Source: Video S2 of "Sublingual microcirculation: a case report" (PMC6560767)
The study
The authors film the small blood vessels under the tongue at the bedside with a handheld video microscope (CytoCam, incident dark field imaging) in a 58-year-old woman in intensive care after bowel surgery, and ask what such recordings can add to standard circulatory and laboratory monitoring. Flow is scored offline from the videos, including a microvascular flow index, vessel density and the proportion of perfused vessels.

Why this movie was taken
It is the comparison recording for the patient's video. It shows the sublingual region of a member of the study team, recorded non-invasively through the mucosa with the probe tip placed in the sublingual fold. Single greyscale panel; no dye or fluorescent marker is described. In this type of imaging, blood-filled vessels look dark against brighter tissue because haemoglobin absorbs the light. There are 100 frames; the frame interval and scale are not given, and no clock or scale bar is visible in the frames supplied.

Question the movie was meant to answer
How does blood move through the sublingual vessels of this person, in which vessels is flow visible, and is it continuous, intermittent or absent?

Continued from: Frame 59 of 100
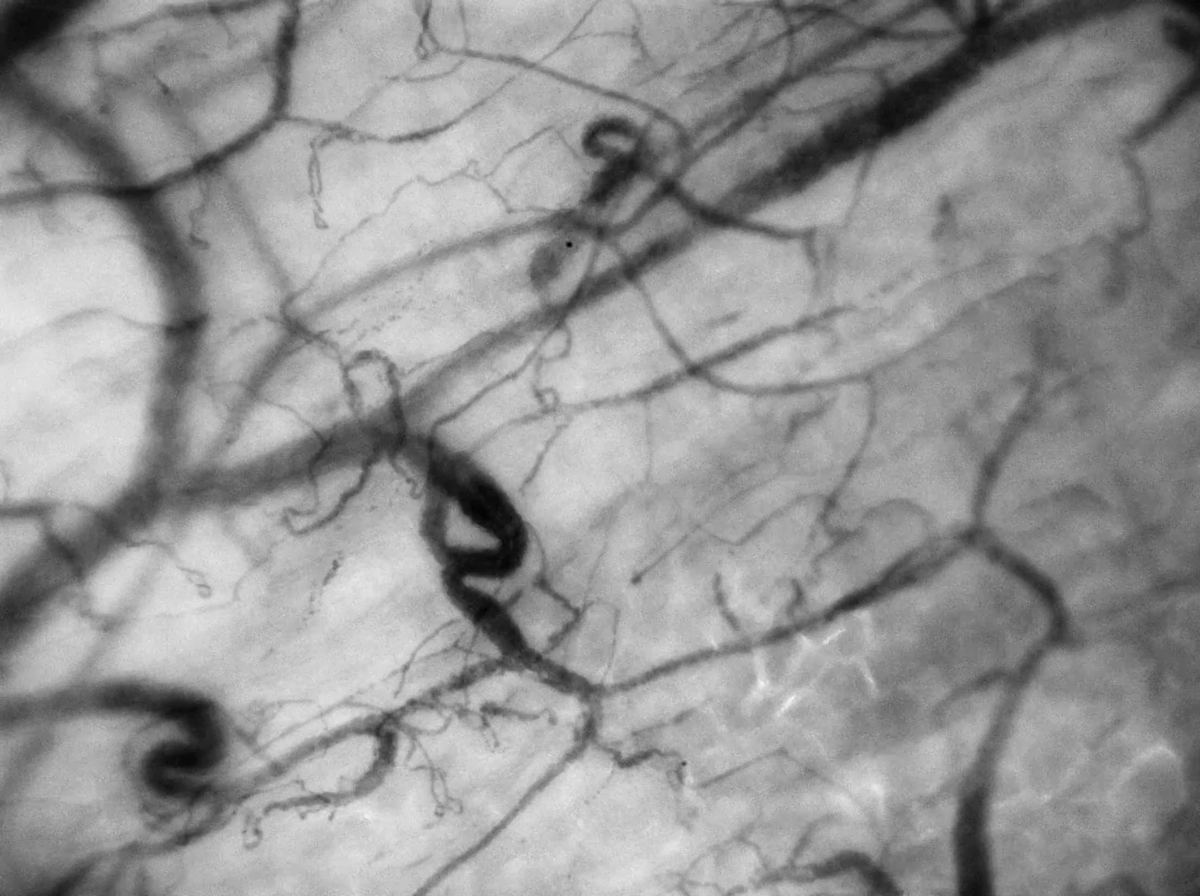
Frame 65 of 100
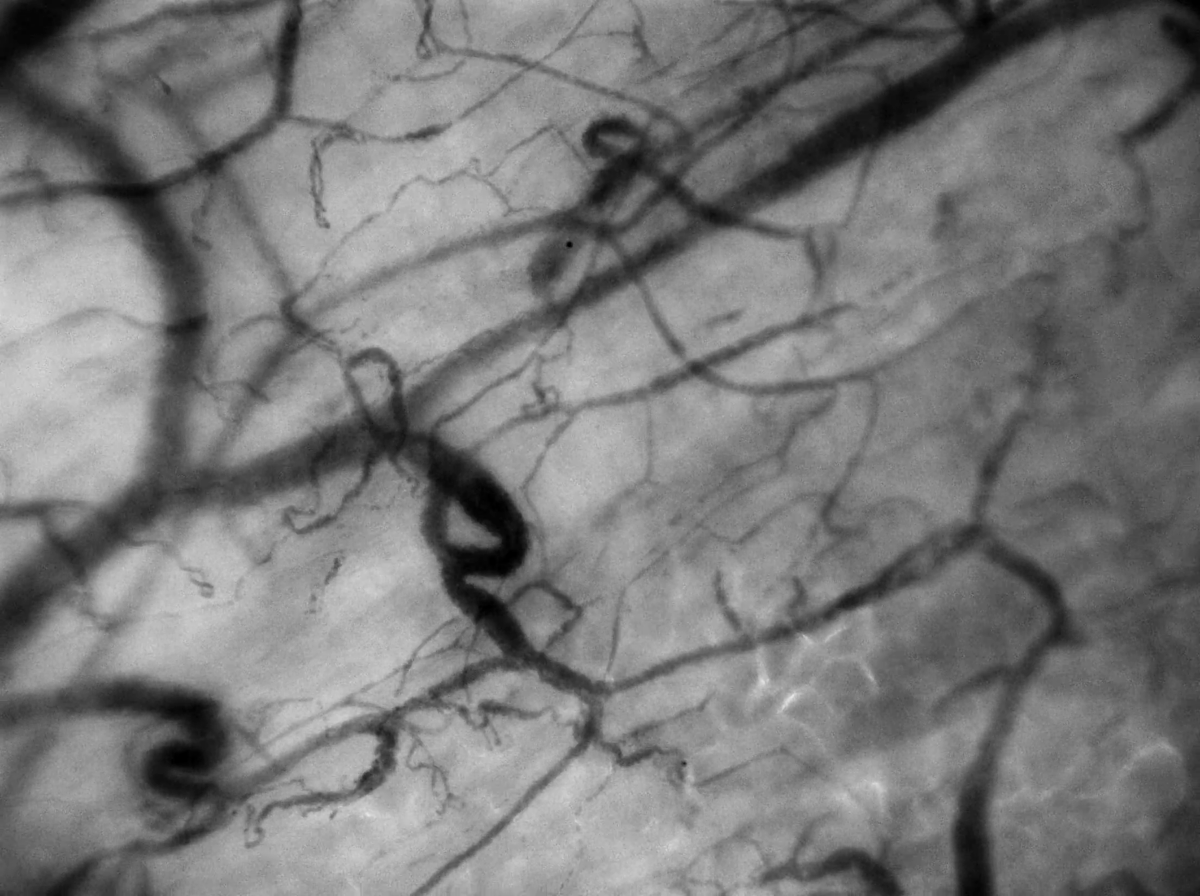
The upper trunk now carries its fastest flow so far. Its coarse grains, easy to follow while blood crept, smear into a smoother column and no longer match well from frame to frame. They probably still move toward the fork, at about half a trunk width or more per frame. The darker field could smooth the texture slightly, but the preceding acceleration supports a real speed-up.

Red cells refill the small arch at the central coil's lower end. The gap in its crown moves on into the outer limb and is gone within about five frames, so the arch stayed open. Plasma gaps also pass the hooked capillary beyond the trunk, and the approaching capillary empties again in the last frame. The hairpin loop trades its granular crown for a denser, more even column.

Between the central coil and the upper trunk, short dark trains appear at different places before giving way to a longer column, too fast for their direction to be read. The arched vessel near the lower coil turns clumpy as other segments even out, again pointing to locally uneven red-cell packing.

The isolated spots do not advance along their row, so very slow or stalled cells remain likely there.

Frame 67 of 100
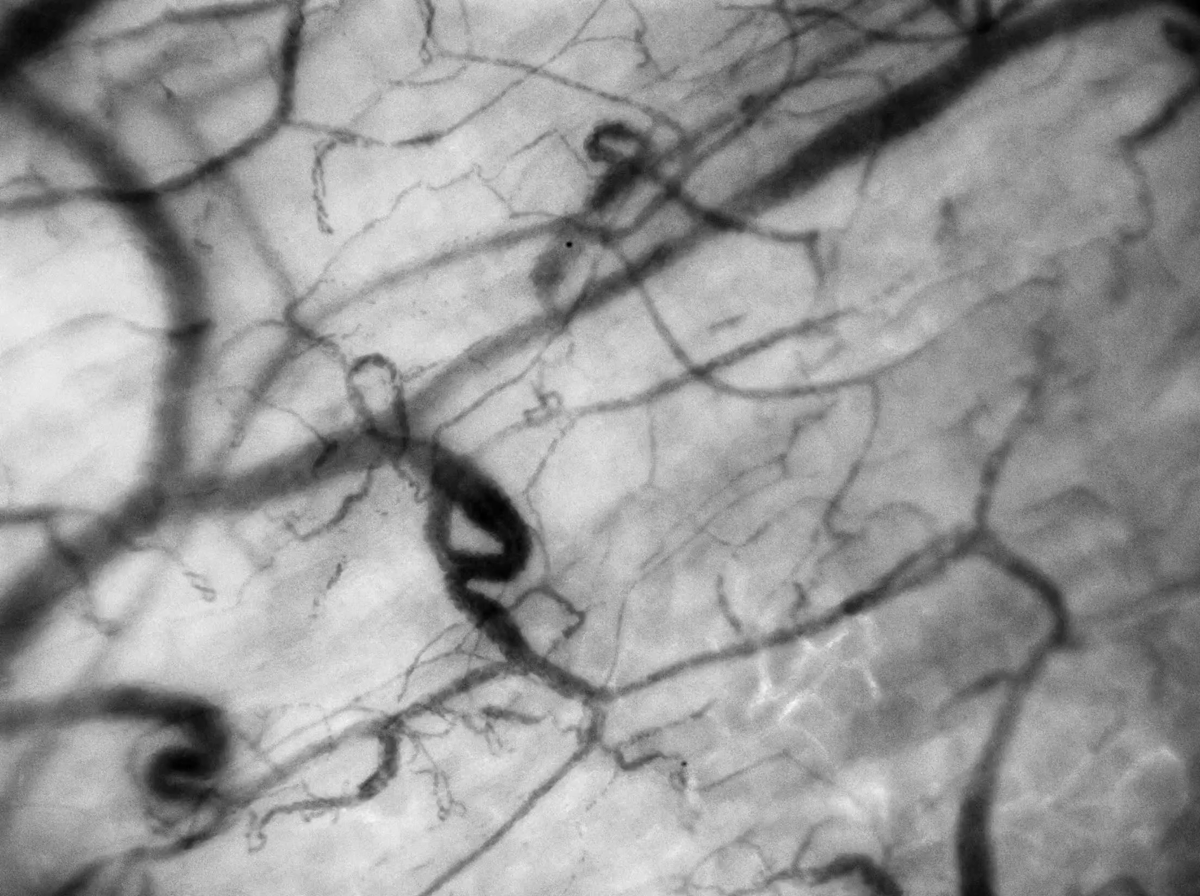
A new red-cell train enters the hooked capillary behind another plasma gap. The approaching capillary, almost empty at the start, regains a column up to the trunk beside the hairpin loop's base. A dense train then overlies the trunk. Beyond it, the hook's near limb and hooked end lose their cells, because the gap that had been in the approaching capillary has now reached them. The wider limb toward the loop's base still holds the cells that passed earlier. This repeats the direction seen before, from the approaching capillary through the hook to the loop's base.

A thin thread of cells is also visible between the small loop nearby and the hook's wider limb, so a side path joins there; its flow direction is not clear in these frames.

The hairpin loop's even column turns pale and granular again but does not empty, while the arched vessel becomes less clumpy. The isolated spots stay along the same short row, still fitting very slow or stalled cells. The field brightens, so paler trunks are no sign of reduced filling. Blood in the upper trunk still runs too fast to match grain by grain.

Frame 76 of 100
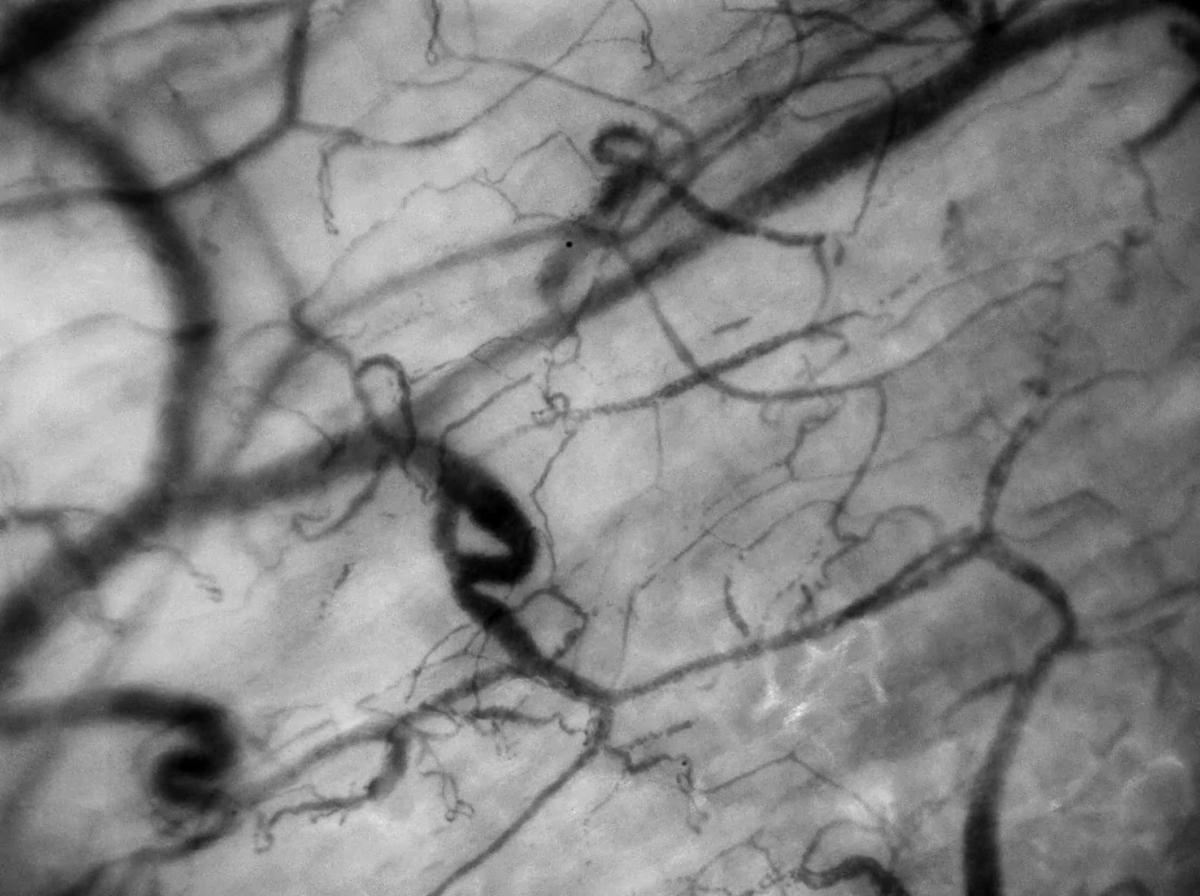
Red cells refill the hooked capillary beyond the trunk within about three frames. The near limb fills first, then the hooked end, while the crossing stays dark, so the train that lay over the trunk has moved on into it. A further short gap follows along the same route before the end, showing continued through-flow.

The side path now shows its direction. A short train appears near the small loop, then midway, then close to the hook's wider limb in successive frames. This path therefore feeds cells into that limb, making it a tributary rather than an outlet.

The upper trunk slows steadily. Its grains become traceable again, still moving toward the fork but with smaller steps in each frame. Since capillaries keep passing trains meanwhile, this slowing belongs to the broad vessel and not to the whole bed.

The hairpin loop's pale, granular crown becomes more even after another brief gap. The capillary between the central coil and the upper trunk is thin and nearly continuous. The isolated spots do not advance, so stalled cells remain likely. Far-side capillaries appear more complete, notably the long arch crossing the upper trunk, but several sharpen together, so focus probably contributes.

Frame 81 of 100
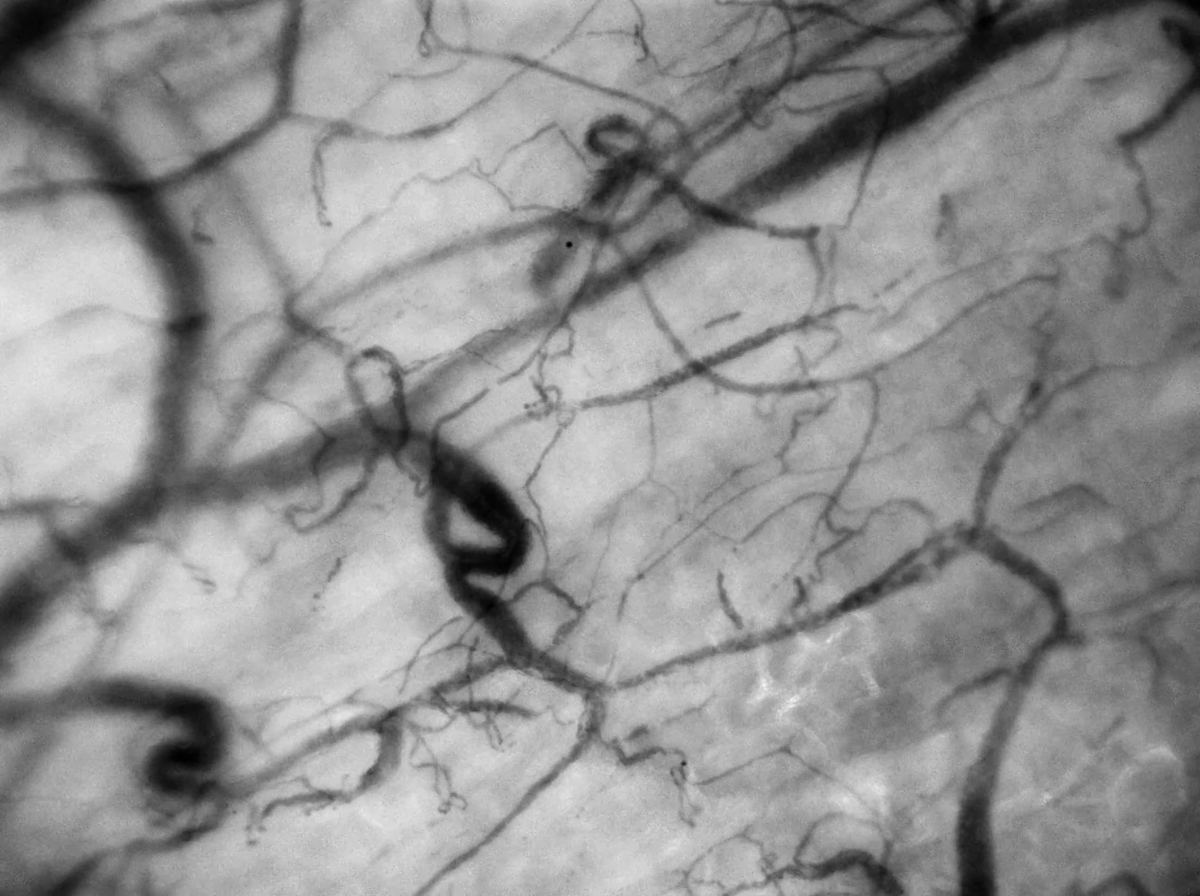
The upper trunk comes almost to rest. Its grains, still edging toward the fork at the start, shift very little by the last frames and keep their pattern. The capillaries continue to exchange cells and plasma, so the hold-up again lies in the broad vessel. The probe only begins to slide strongly over the tissue in the last frame, so movement alone does not explain the slowing; steady pressure still could.

In the hairpin loop another gap follows the established direction. It lies at the base of the limb nearer the coil, then reaches the upper limb, then thins the crown, while cells remain in the other limb. The capillary between the central coil and the upper trunk goes from nearly continuous to a dark train with a pale gap. These brief losses again favour uneven red-cell packing over a general fall in capillary perfusion.

The column where the fine approaching capillary crosses the trunk stays visible, as it has for most of the recording, while the approaching stretch thins once and recovers. It remains one open vessel with the hook.

The isolated spots keep their places without advancing, so very slow or stalled cells remain likely there.

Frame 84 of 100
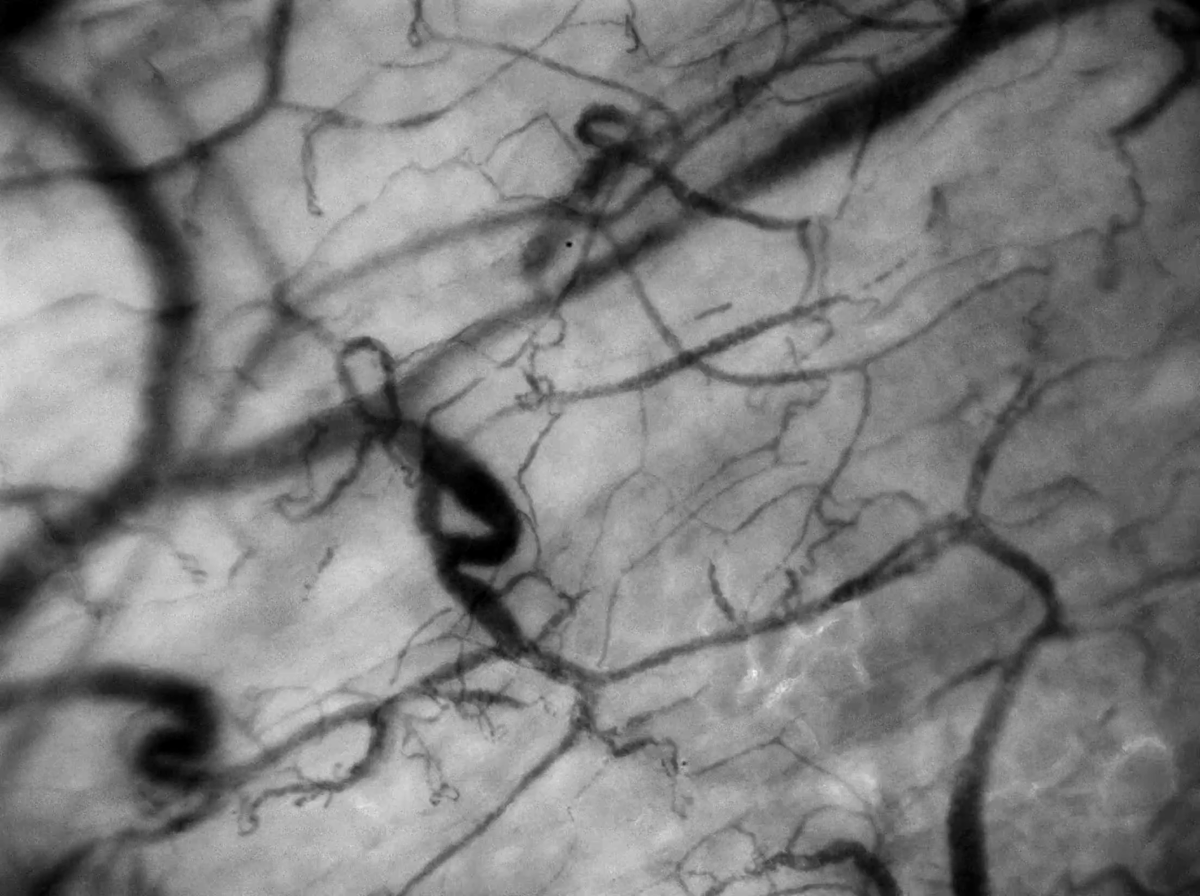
Plasma gaps and red-cell trains keep crossing the capillaries while the upper trunk stays almost at rest. In the small arch at the central coil's lower end, a gap enters beside the coil, crosses the crown and reaches the outer limb, repeating the direction seen twice before. The hairpin loop refills: its thinned crown becomes more even in the next frame and then a dense column, so that thinning was brief.

In the fine capillary approaching the trunk, the column largely disappears by the last frame, leaving a short dark segment farther back, while the hooked capillary beyond stays filled. A new plasma gap has entered behind the cells now in the hook.

A short dark segment appears again in the side path, between the isolated spots and the small loop. Because a train passed here before, cells re-entering an open, plasma-filled vessel explain it well, although the darker field also makes it clearer.

The isolated spots do not advance, leaving very slow or stalled cells likely. The probe slides over the tissue during these frames, but the pattern inside the upper trunk stays nearly fixed relative to the vessels crossing it, so its blood is close to stopped.

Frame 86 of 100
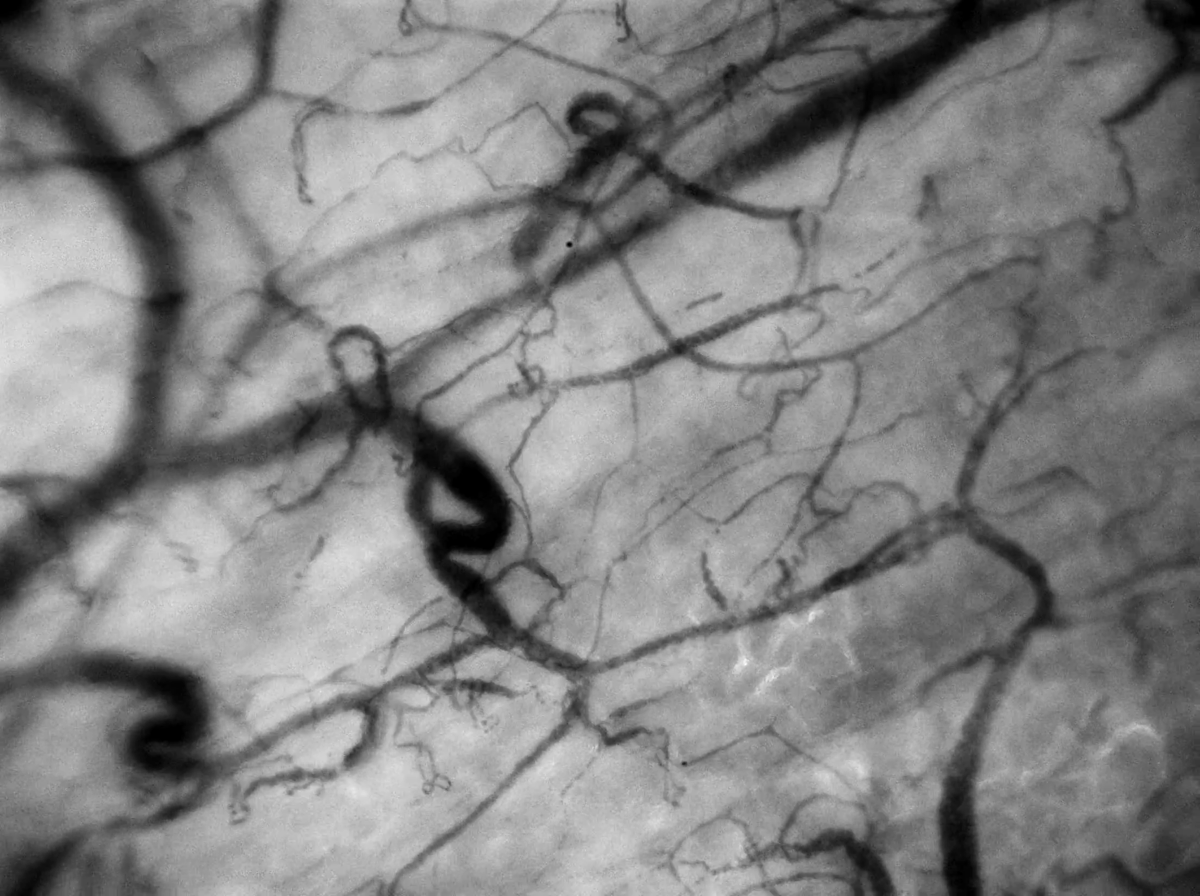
Red cells again advance toward the hooked capillary beyond the trunk, repeating the pattern seen earlier. The approaching capillary, nearly empty apart from a short segment farther back, regains a column up to the trunk as the gap reaches the crossing. A dense train then overlies the trunk, while the hook's near limb and end thin out because the gap has moved into them.

A second train comes from the other side. The short segment near the small loop lengthens along the side path and reaches the hook's wider limb, so that the two run unbroken. It moves toward the hook, as an earlier train did, so two streams probably meet in that limb before the loop's base. The fuller side path at the very time the hook thins could reflect easier inflow when the neighbouring stream carries fewer cells, but that is a guess.

Between the central coil and the upper trunk, dashes of red cells merge into a nearly continuous column. The hairpin loop stays filled, and the isolated spots do not advance. The upper trunk remains nearly still.

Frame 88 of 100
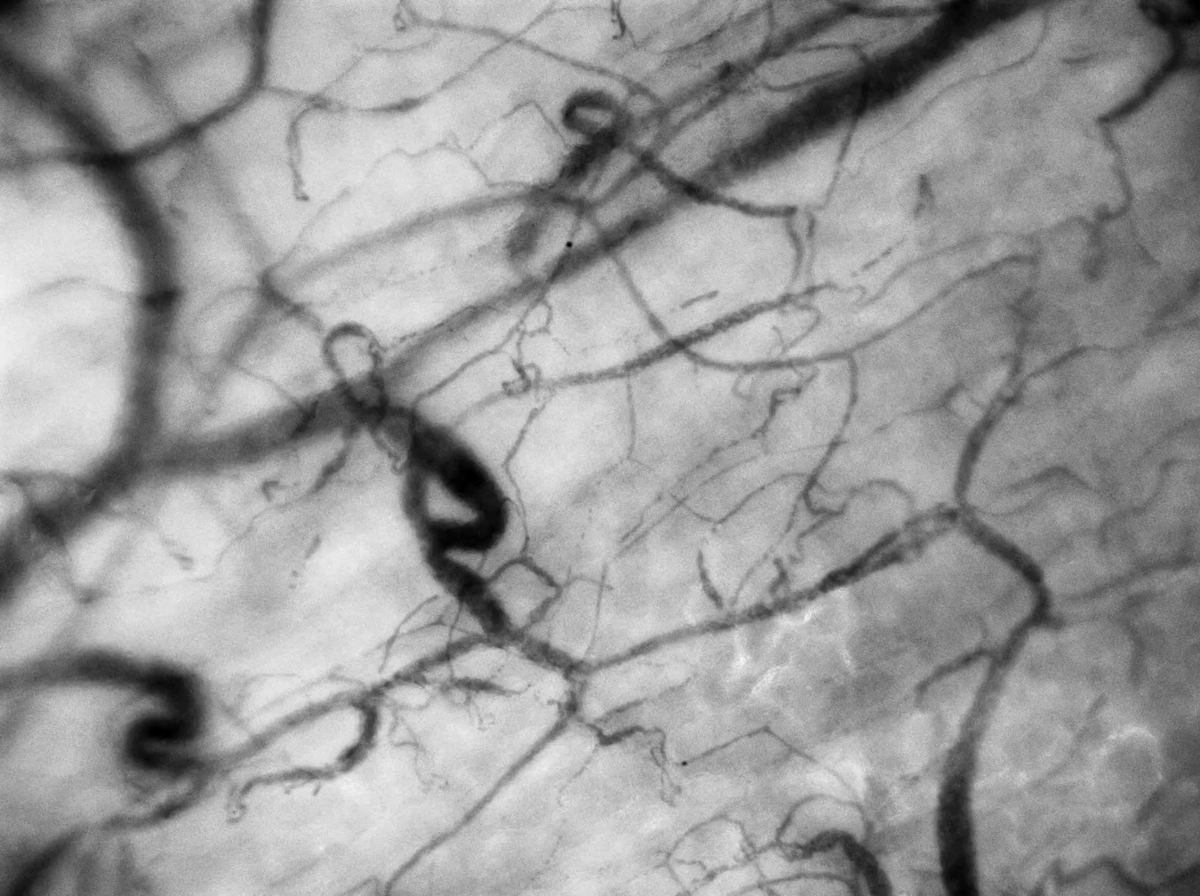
A red-cell train passes from the trunk crossing into the hooked capillary, completing the sequence begun before. The dense train over the trunk gives way within one frame to a filled near limb beyond it. In the next frame that limb is almost empty, and the cells sit mainly in the hooked end. Meanwhile another dark segment lies over the trunk, so supply continues behind a plasma gap.

The limb toward the loop's base becomes uneven, with a dense segment midway, probably the train delivered by the side path, ahead of the thinner stretch left by the hook's gap.

In the hairpin loop, a gap starts at the base of the limb nearer the coil and climbs it toward the crown, so its paling is mostly a passing plasma gap; the brighter field adds to it.

Blood in the upper trunk, nearly still until now, begins to move backward, away from the fork. This comes as the probe slides across the tissue, so a pressure change is a likely cause (reversal counts as a pressure sign, PMC4722634). The capillaries do not reverse. The isolated streak and spots do not advance, so stalled cells remain likely there.

